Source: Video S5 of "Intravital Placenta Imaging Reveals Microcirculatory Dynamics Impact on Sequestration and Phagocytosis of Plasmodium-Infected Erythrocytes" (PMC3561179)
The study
The authors surgically expose the placenta of living, anaesthetised pregnant mice, still attached to the uterus, and film it by two-photon microscopy to study maternal blood circulation and the behaviour of Plasmodium berghei-infected erythrocytes in the labyrinth, the inner region where maternal and fetal blood exchange.

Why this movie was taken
It is the non-infected condition, a pregnant BALB/c mouse at gestational day 18. Only red is shown: Dextran-Rhodamine, injected intravenously just before imaging, labels the maternal blood fluid. Black shapes inside the red spaces are erythrocytes, which exclude the dye. Single panel, one focal plane, 60X objective, about 1.8 s per frame; the printed clock runs from 0.00 to 5.43 min. The caption gives the scale bar as 30 µm (the related figure states 50 µm for its own bar). Living tissue can shift during filming; the authors used stabilisation software for analysis, but whether this file is stabilised is not stated.

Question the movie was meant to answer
How does maternal blood move through the blood spaces of the labyrinth in a non-infected placenta late in gestation?

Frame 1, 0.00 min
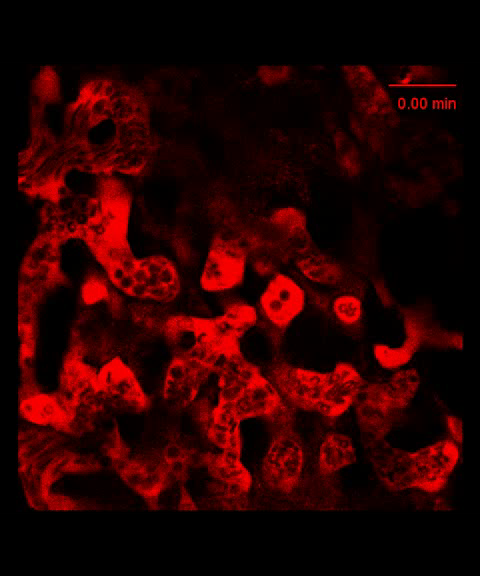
The placental labyrinth is carrying maternal blood through an irregular network of spaces, apparently at very different speeds from one space to the next. From other work, these spaces are lined by fetal trophoblast rather than endothelium. Maternal blood reaches the fetal side through arterial canals and percolates back toward the maternal veins, exchanging gas and nutrients across three trophoblast layers with fetal capillaries. Dextran fills the maternal plasma, so the unlabelled tissue between spaces is probably trophoblast and fetal vessels, whose blood should carry little dye. Maternal erythrocytes appear as dye-excluding silhouettes, and their movement will report flow without parasites or the inflammation they cause.

The dye has already reached spaces across much of the plane, so they are perfused. In the large channels at the upper left and lower left, erythrocytes are drawn into parallel streaks, as expected when cells move substantially during the scan. In the curved, blunt-ended space below the upper channel, they keep round, crisp outlines, suggesting slow or paused flow. Cell content also varies: some spaces are packed, while one angular space holds just two cells in plasma. That blunt end may simply be where the vessel leaves the focal plane. Speed and direction need later frames.

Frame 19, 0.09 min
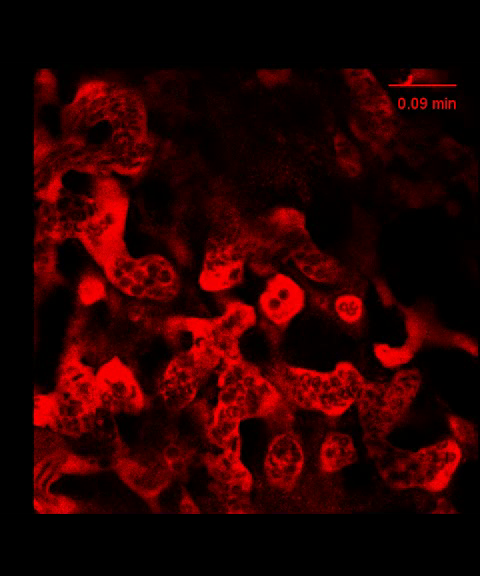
Over about five seconds, maternal blood exchanges quickly in some labyrinth spaces while neighbouring ones barely move, so local flow is strongly uneven. The same two erythrocytes stay in the angular space, and the curved, blunt-ended space keeps nearly the same packing, which supports the earlier suggestion of slow or paused flow there.

By contrast, erythrocytes enter plasma-rich parts of the central branched space, and the oval space beside it swaps a few round cells for many smaller profiles. In the paired spaces at lower left, the cells rearrange repeatedly, some as dark bars, probably discs seen edge-on. The large left-hand channels still carry streaked cells, with no clear direction.

The image border shifts while the walls stay nearly fixed, so drift has probably been corrected; a small focal change could still alter some profiles. Probably resistance and pressure differences between branches divide the flow, leaving some spaces briefly nearly still without any parasite.

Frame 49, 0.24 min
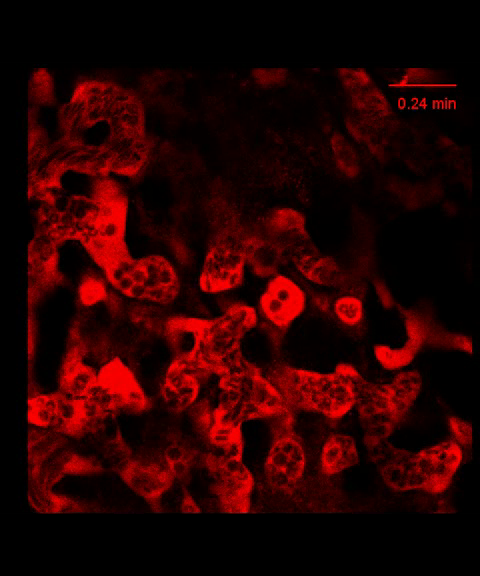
Maternal blood speeds up in the central branched space and moves in uneven batches of cells and plasma, while nearby spaces stay almost still for another nine seconds. The branch's upper tip briefly clears of erythrocytes, then refills. A cell-poor plasma pocket later opens in its lower limb, and the cells there now look elongated and streaked. At the junction, cell patterns that could still be matched between scans at first are replaced completely from about 0.12 min, so transit has become faster. Cells probably divide unequally from plasma where branches split, so hematocrit fluctuates.

A solid dark, round cell sits just above the constriction at the far end of this limb at 0.18 min and lies in the constriction by 0.24 min, with plasma and smaller cells around it. It probably came from the branch, which hints at flow away from the junction there. The peaked space at lower left loses most of its cells, while parallel dark bars, probably discs aligned edge-on by flow, gather at its junction with its neighbour.

The two erythrocytes in the angular space and the cluster in the blunt-ended space hold their positions. The neck leading to that cluster stays plasma-filled, so little blood probably enters. With 1.8 s between scans, net flow direction remains uncertain.

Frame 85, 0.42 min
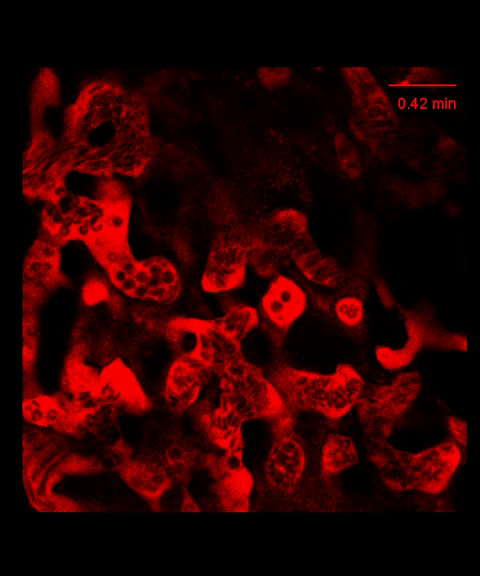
Maternal blood continues to turn over within seconds in the central branched space, while its slow neighbours hold their cells for another eleven seconds. Erythrocytes fill the branch's lower limb, then leave its far end mostly plasma by 0.42 min, so cell-rich and plasma-rich batches still alternate rather than settling into steady flow.

At lower left, erythrocytes repeatedly regroup at the base of the peaked space, first as round profiles, then as stacked bars. Only a few enter and the tip stays plasma, so the peaked space is probably a side pocket that the main stream skims past. The compartment beside it also loses most of its visible cells.

The blunt-ended cluster and the two cells in the angular space persist. One erythrocyte in the broad plasma region above the cluster shifts slightly away from it, then stays put, and a faint profile appears at the cluster's neck. The neck is therefore not strictly cell-free: exchange is probably slow, though a small focal change could reveal such a cell.

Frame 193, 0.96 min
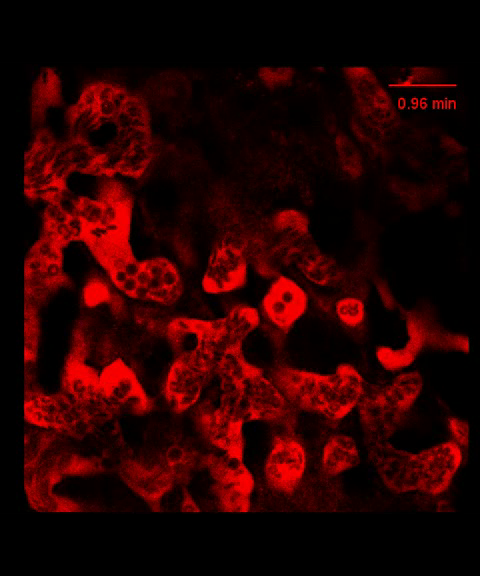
Maternal flow differs from space to space for nearly a minute, and one stalled space now starts to move. In the oval space to the lower right, large round cells keep their arrangement until about 0.63 min; the pattern then breaks up, and the space is partly swept to plasma by 0.99 min. This pocket was therefore paused, not sealed.

In the looped channel at upper left, a large, solid dark, round cell lingers near the top from 0.48 to 0.60 min, and a similar one near its inner bend from 0.75 to 0.87 min. Each shifts only about one to one and a half of its own diameters in some seven seconds, while the erythrocytes around it are replaced between every pair of scans. These cells are larger than the erythrocyte discs elsewhere, so they are probably leukocytes slowed along a wall outside the focal plane, although no leukocyte marker is present.

The compartment beside the peaked space, cell-poor at first, packs with erythrocytes after about 0.84 min. A small cluster enters the peaked space's lower part and lingers while its tip stays plasma. Erythrocytes also push into the broad plasma region above the blunt-ended cluster, yet the cluster keeps its arrangement. The two cells in the angular space and the small group in the round space to its right remain. Because dye was injected just before imaging, plasma must have reached these spaces recently, so they are probably slowly or intermittently perfused.

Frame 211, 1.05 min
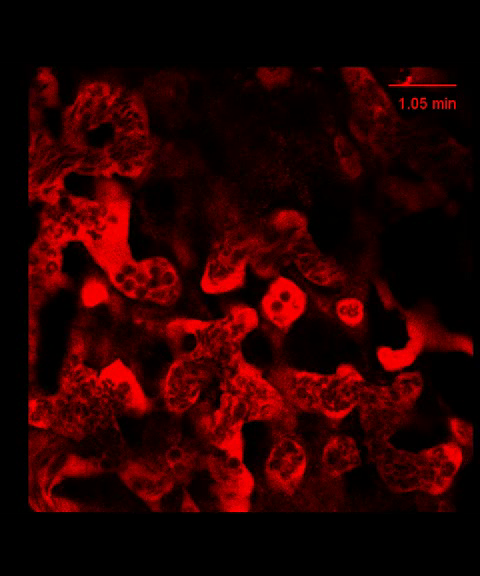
Maternal erythrocytes crowd the paired spaces at lower left while open channels keep replacing their contents between scans. They pack the compartment beside the peaked space and its base over about five seconds. The cluster that had lingered there is no longer distinct and the tip remains plasma, so this side pocket receives cells mainly near its mouth in this interval.

The looped upper-left channel shows a mixture of streaks and small round outlines, but no cell pattern persists from one scan to the next. Round outlines here therefore show only that a cell moved little while being scanned, not that the stream had nearly stopped. In the central branched space, the upper tip clears again while dark bars, probably edge-on discs, line up at its junction. The oval space below and to the right, recently released from its pause, swaps scattered small profiles for larger rounded cells and holds them briefly.

The two cells in the angular space stay put, but faint extra marks appear near its wall. These could be slowly entering cells or a slight focal shift, which might also explain subtle changes in the blunt-ended cluster.

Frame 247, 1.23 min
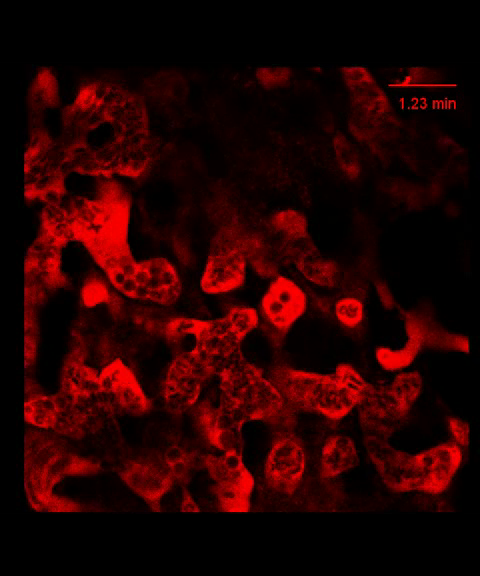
Maternal blood in the central branched space slows as it fills with erythrocytes, and a dense mass of cells gathers in its lower limb. Streaked cells dominate until about 1.11 min; by 1.23 min small outlines crowd the branch from its upper tip downward and can partly be matched from one scan to the next. In the lower limb, large dark clumps occupy the formerly plasma-rich stretch just above the constriction from about 1.20 min, while the solid dark cell already in the constriction stays put. Crowding and raised resistance at this narrow outlet probably slow the branch upstream, although a fall in driving pressure could slow and crowd the cells too. A few bars also enter the branch's upper-left arm, until now mostly plasma.

In the space to the right, parallel bars, probably edge-on discs, line up at its far end, but its cells are still replaced between scans, as are those in the looped upper-left channel. The slowing is therefore local.

In the peaked space, erythrocytes now reach close to the tip, so cells can enter this pocket deeply, though intermittently. The two cells in the angular space, the small group in the round space and the blunt-ended cluster largely hold their positions, so faster flow nearby still bypasses them.

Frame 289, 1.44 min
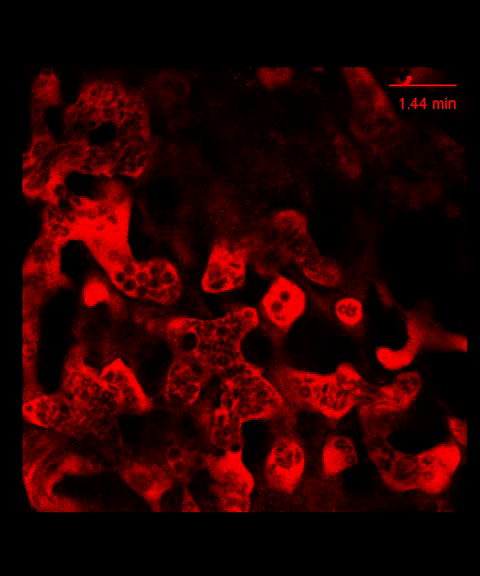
Maternal blood in the central branched space stays slow and crowded, and the dense cell mass in its lower limb now plugs the way to the compartment beyond. Through 1.32 min the mass fills the limb above the constriction. At 1.35-1.38 min it shifts, the dark cell leaves the constriction, and another dark body comes to rest just above it. A few cells pass, and by 1.44 min the compartment beyond is mostly plasma. The junction's cells remain partly recognisable between scans, the slowest this branch has been since the first seconds of the movie. A partial plug that passes plasma but few cells would explain both the crowding upstream and the clear compartment downstream, though cause isn't proved.

Flow does not stop everywhere in the branch: elongated profiles sweep its right-hand limb at about 1.38-1.41 min, and erythrocytes pack into the upper-left arm, so blood is probably diverted around the blocked path. The small space at lower right also becomes plasma-rich, leaving cells along its upper edge.

The broad plasma region above the blunt-ended cluster clears by about 1.38 min, then a few cells re-enter by 1.44 min. A faint profile lies in the neck, but the cluster persists, as do the two cells in the angular space.

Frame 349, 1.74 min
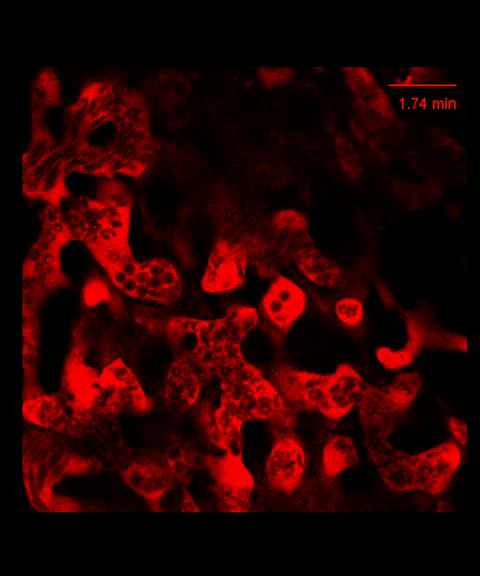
Maternal erythrocytes gather at the entrance to the blunt-ended space without flowing through it. Over about 18 seconds, the broad plasma region above it goes from a few cells to a crowded group, including bars and crescents that are probably tilted or edge-on discs, and by 1.71-1.74 min this group is nearly still. The plasma-filled stretch below stays nearly empty, its faint profile hardly moves, and the cluster keeps its packing. Cells thus probably turn over at the mouth while little pressure drives them inward, although an outlet outside this plane can't be excluded.

The plug in the lower limb of the central branch holds just above the constriction, with clear plasma directly beyond it. Upstream, the junction stays crowded and slow, its rounded outlines rearranging rather than being swept away. The oval limb hanging off the junction also settles: its plasma dims as cells pack it, and from about 1.65 min the same cells can be followed from scan to scan. Its walls stay in view, so blood there has probably slowed, though a small focal change could add to the dimming.

The compartment beside the peaked space, packed earlier, opens into a broad plasma pocket from about 1.68 min. The looped upper-left channel keeps replacing its cells at every scan. The two cells in the angular space remain.

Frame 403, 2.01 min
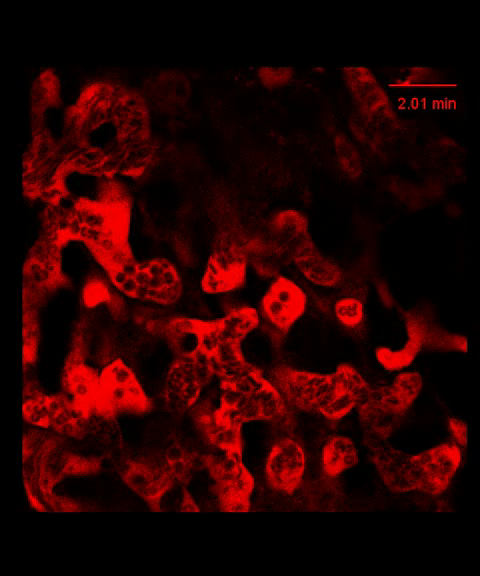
Maternal blood speeds up again through the central branched space as the plug in its lower limb gives way. Dark cells still sit above the constriction at 1.80 min; at 1.83 min the limb opens to plasma, and by 1.86 min erythrocytes appear in the compartment beyond. The junction's cells stop matching between scans at about the same time, and by 1.92 min streaks sweep the lower part as a plasma pocket opens in the upper arm. The timing favours relief of a local obstruction, although a rise in driving pressure could have dislodged the plug. A round dark cell occupies the constriction again by 1.98 min, now with cells and plasma passing.

The oval limb off the junction does not share this recovery: the same tightly packed cells stay in place with little plasma between them.

The peaked space loses the cells at its base soon after 1.80 min, keeping a few rounded ones in plasma near its tip. Most cells gathered above the blunt-ended cluster withdraw toward the junction by 2.01 min without displacing it, supporting turnover at the mouth. The two cells in the angular space also persist after two minutes. The upper-left loop remains in rapid turnover, with no scan-to-scan pattern to show slowing.

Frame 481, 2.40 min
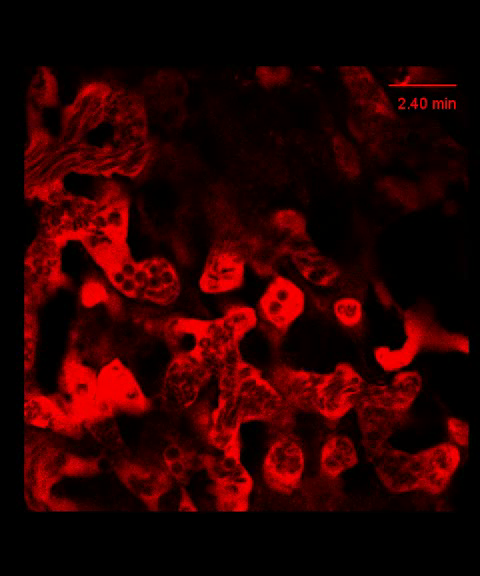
Maternal blood keeps moving through the open labyrinth paths while the side spaces exchange only a few cells. In the central branched space, stacked bars, probably edge-on discs, cross the junction at about 2.13-2.19 min and give way to small round outlines; by 2.40 min, lengthwise streaks run down its lower part. The packed oval limb beside it stays nearly motionless.

In the looped channel at upper left, a large, solid dark, round cell appears beside the central island at 2.10 min and is seen at successive positions along the island's wall until 2.19 min, while the erythrocytes around it are replaced at each scan. Its size and lag behind the stream again suggest a leukocyte, though its identity is not marked.

In the peaked space, a large round cell stays below the tip until about 2.25 min, then slides down the far wall over about nine seconds, while a separate small profile stays at the tip. That slow descent in nearly cell-free plasma reports weak local movement.

The mouth above the blunt-ended space empties by about 2.10 min, then refills with bars and crescents from 2.25 min. The cluster still holds its packing. The faint cells in the neck disappear, having moved or left focus. The angular space's two cells remain.

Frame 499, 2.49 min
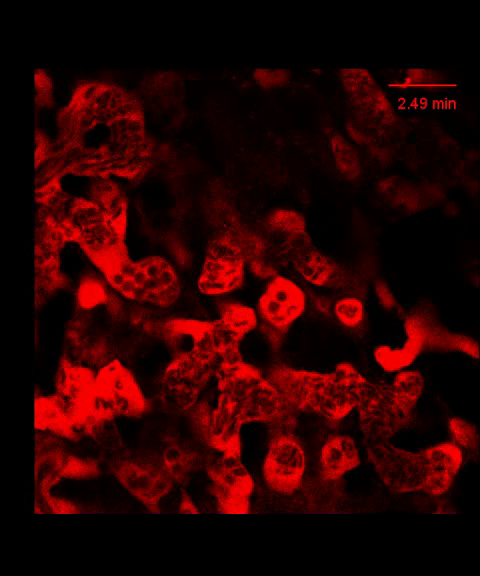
Maternal blood in the side pocket at lower left is now pushing inward. Over about five seconds, new erythrocytes, several as bars that are probably tilted discs, gather at the base of the peaked space. The round cell that had slid down the far wall reaches its lowest point at about 2.40-2.43 min, then turns back toward the tip and midline by 2.49 min. A small inflow probably displaces plasma and cells together. The separate small profile near the tip stays where it was.

In the central branched space, erythrocytes crowd from the junction toward the oval limb running down and left, whose own packed cells move little. The upper-left arm stays mostly plasma, consistent with unequal division of cells between branches. For one pair of scans near 2.46 min the junction's cell pattern is largely preserved, so flow there pauses only very briefly.

The mouth above the blunt-ended cluster packs further, but the neck stays clear and the cluster holds. The angular space keeps its two cells, with extra marks near its lower wall. The whole tissue shifts slightly at this moment, so those marks are as likely to reflect a focal change as newly arrived cells.

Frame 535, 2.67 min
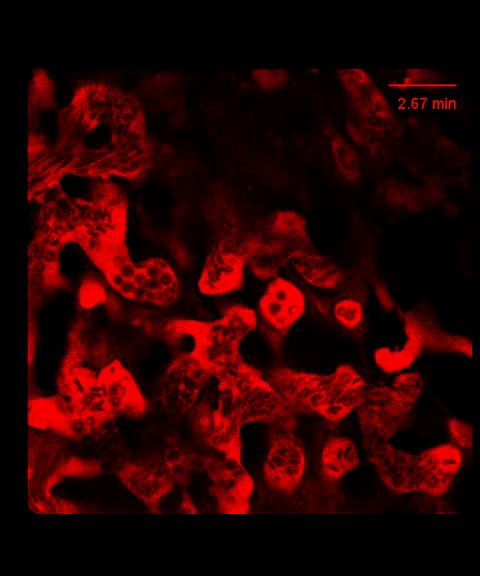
A dense clump of maternal cells travels through the compartment at lower left and enters the peaked side pocket. First the bars at the pocket's base shift toward the neighbouring compartment, leaving the pocket mostly plasma by 2.58 min. Meanwhile a dark, rounded clump comes down from the compartment's upper end, reaches the shared opening at 2.61-2.64 min and lies just inside the pocket by 2.67 min, with bars, probably edge-on discs, lined up behind it. So cells move out and then in within about ten seconds. The moving clump could be stacked erythrocytes, a group around a leukocyte, or both. A small profile stays near the tip throughout, so the pocket exchanges contents through its opening rather than being flushed.

In the central branched space, plasma opens beside the junction from about 2.61 min while erythrocytes refill the upper tip, and its lower part and the space to its right show aligned streaks at 2.67 min. The oval limb off the junction remains packed and nearly still, so the open path runs past it.

Cells above the blunt-ended cluster draw back toward the junction, but the cluster holds, as do the angular space's two cells.

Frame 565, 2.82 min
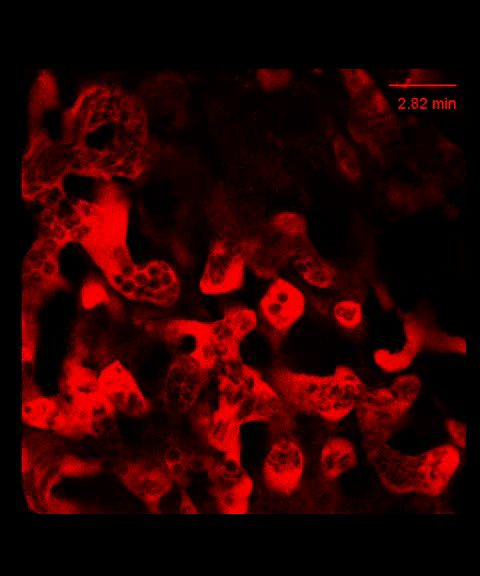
The clump of maternal cells that entered the peaked side pocket now breaks into smaller dark groups and settles at its far base. By 2.76-2.82 min two or three such groups line the base and far wall while the compartment beside it thins to plasma with scattered discs, and the small profile near the tip stays. The pocket has thus taken in cells and kept them, at least for these seconds, rather than passing them on.

In the central branched space, erythrocytes lengthen and align from the upper tip into the junction by 2.73 min, and dark elongated profiles sweep across it at 2.79 min. By 2.82 min plasma opens beside rounder clumps, but the cells are still replaced from scan to scan, so rounder outlines alone do not show that flow has slowed. The oval limb beside it has lost most of its visible plasma and its cells stay fixed.

Cells above the blunt-ended space withdraw fully to the junction; the cluster does not follow. A faint profile again sits in the neck, so a cell there may simply have returned to focus. The most obvious extra mark in the angular space disappears while its two cells stay, which argues against lasting entry of a new cell there.

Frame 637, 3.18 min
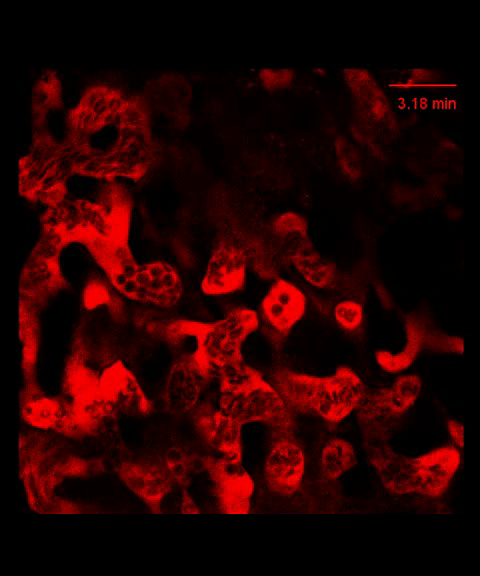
Maternal blood again pushes into the mouth of the blunt-ended space without flushing it. The region above the cluster stays plasma-filled until about 3.00 min, receives a few erythrocytes at 3.06 min, then a row of bars, probably tilted or edge-on discs, and is crowded along its upper side by 3.18 min. It was most nearly cell-free around 0.57, 1.35, 2.10 and 2.94 min, an interval of roughly 45-50 seconds. That is far slower than a heartbeat, so slow shifts in upstream tone or pressure are possible, although four cycles in one space don't establish a rhythm. The neck's faint profile and the cluster persist, as do the angular space's two cells.

In the central branch's lower limb and the space to its right, long streaks appear together at 3.06 min, while rounder clumps remain in the upper arm. The oval limb off the same junction is essentially motionless, its packed cells unchanged from scan to scan and almost no plasma visible between them, so near-stasis lies directly beside through-flow.

At lower left, the peaked space's tip is now plasma and its lingering small profile, last clear at about 2.94 min, is gone, having moved or left focus. The cell groups stay along the far wall and base, so exchange is still limited.

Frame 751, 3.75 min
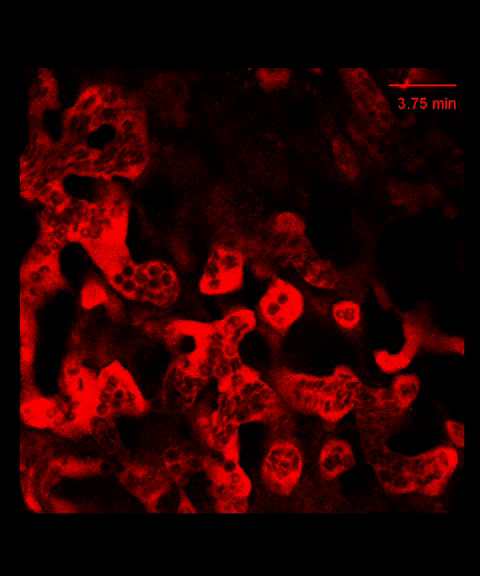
Maternal blood runs past both a slow-moving cell and a stalled side limb in this interval. In the looped channel at upper left, a large, solid dark, round cell appears beside the central island at 3.33 min and creeps along its wall until 3.63 min, advancing only about two of its own diameters in 18 seconds while other cells stream by. This is the clearest such case so far; the behaviour fits a leukocyte rolling or crawling on trophoblast, but no marker identifies it and a wall contact isn't resolved.

The oval limb off the central junction keeps the same packed cells until about 3.63 min. From 3.66 min plasma and a few round cells enter its upper end, so the blockage is starting to open from the junction side.

In the central branched space, elongated erythrocytes run into the junction at 3.36-3.45 min and line up as bars at 3.54 min. By 3.75 min large, separate discs sit in plasma, yet the cells are still replaced between scans, so this is better read as lower hematocrit than as slowing. Erythrocytes also enter the branch's formerly plasma-filled lower end and remain there.

In the peaked space, cells that had kept to the base and far wall spread well inside from about 3.42 min. Erythrocytes spread farther across the mouth of the blunt-ended space, but its cluster keeps its packing, as do the angular space's two cells.

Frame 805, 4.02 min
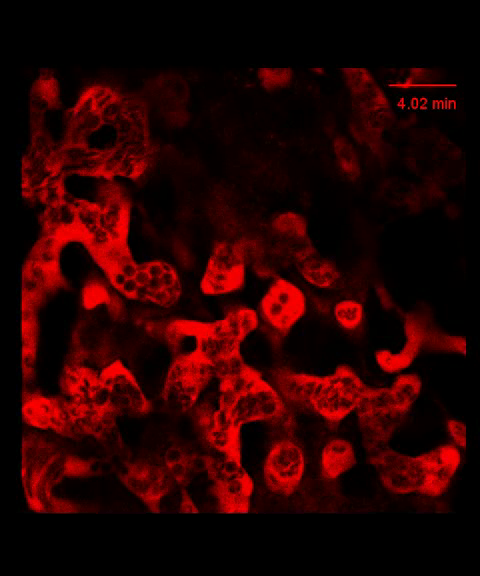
Maternal blood re-enters the oval limb off the central junction, ending more than two minutes of near-stasis. Plasma and round erythrocytes push in from the junction end while the old, tightly packed cells still sit at the far end through about 3.93 min. By 4.02 min that packed pattern is lost and the limb brightens with plasma. The long-held cells have probably been flushed out or dispersed, so this was a reversible pause, not a permanent blockage; the route by which they left isn't visible.

In the central branch itself, streaked erythrocytes run through the lower part at 3.78-3.84 min while cells in the upper arm stay more distinct. By 4.02 min, parallel bars, probably edge-on discs, stack across the junction.

At lower left, the compartment beside the peaked space changes from mostly plasma to packed with erythrocytes from about 3.84 min. Inside the peaked space the small cells thin to a few profiles, including one large dark body, and then a denser group occupies its lower part by 4.02 min, leaving plasma at the tip. This again fits intermittent exchange through the shared opening.

Erythrocytes above the blunt-ended space draw back into a row by 3.84 min, then extend inward again by 4.02 min. The cluster keeps its packing and the angular space its two cells, so flow still bypasses both.

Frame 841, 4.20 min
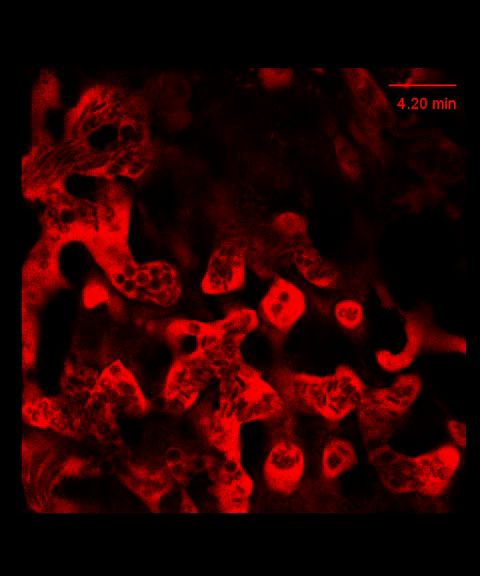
Maternal erythrocytes penetrate the side pocket at lower left almost to its tip, then partly thin out, in about eleven seconds. The group low in the peaked space fills most of it by 4.05 min and reaches close to the tip by about 4.14 min. By 4.20 min one round cell sits near the tip and others line the far wall and base, with plasma opening between. This again fits back-and-forth exchange.

The oval limb off the central junction now carries moving blood again: bright plasma surrounds cells that change at every scan. In the rest of the central branch, profiles stay streaked or crowded, but plasma opens in its right-hand limb by 4.20 min. A cell or two appears in the upper-left arm, mostly plasma at this stage, probably through uneven partitioning at the junction. The oval space at lower right separates into cells above and plasma below, while cells appear centrally in its small neighbour.

The upper-left loop streaks strongly on its left but keeps rounder outlines on its right, a spatial difference seen through most of the recording, so speed or flow direction probably varies within one channel. Cells draw back from the mouth above the blunt-ended cluster at about 4.14 min and begin to return by 4.20 min; that cluster and the angular space's pair persist.

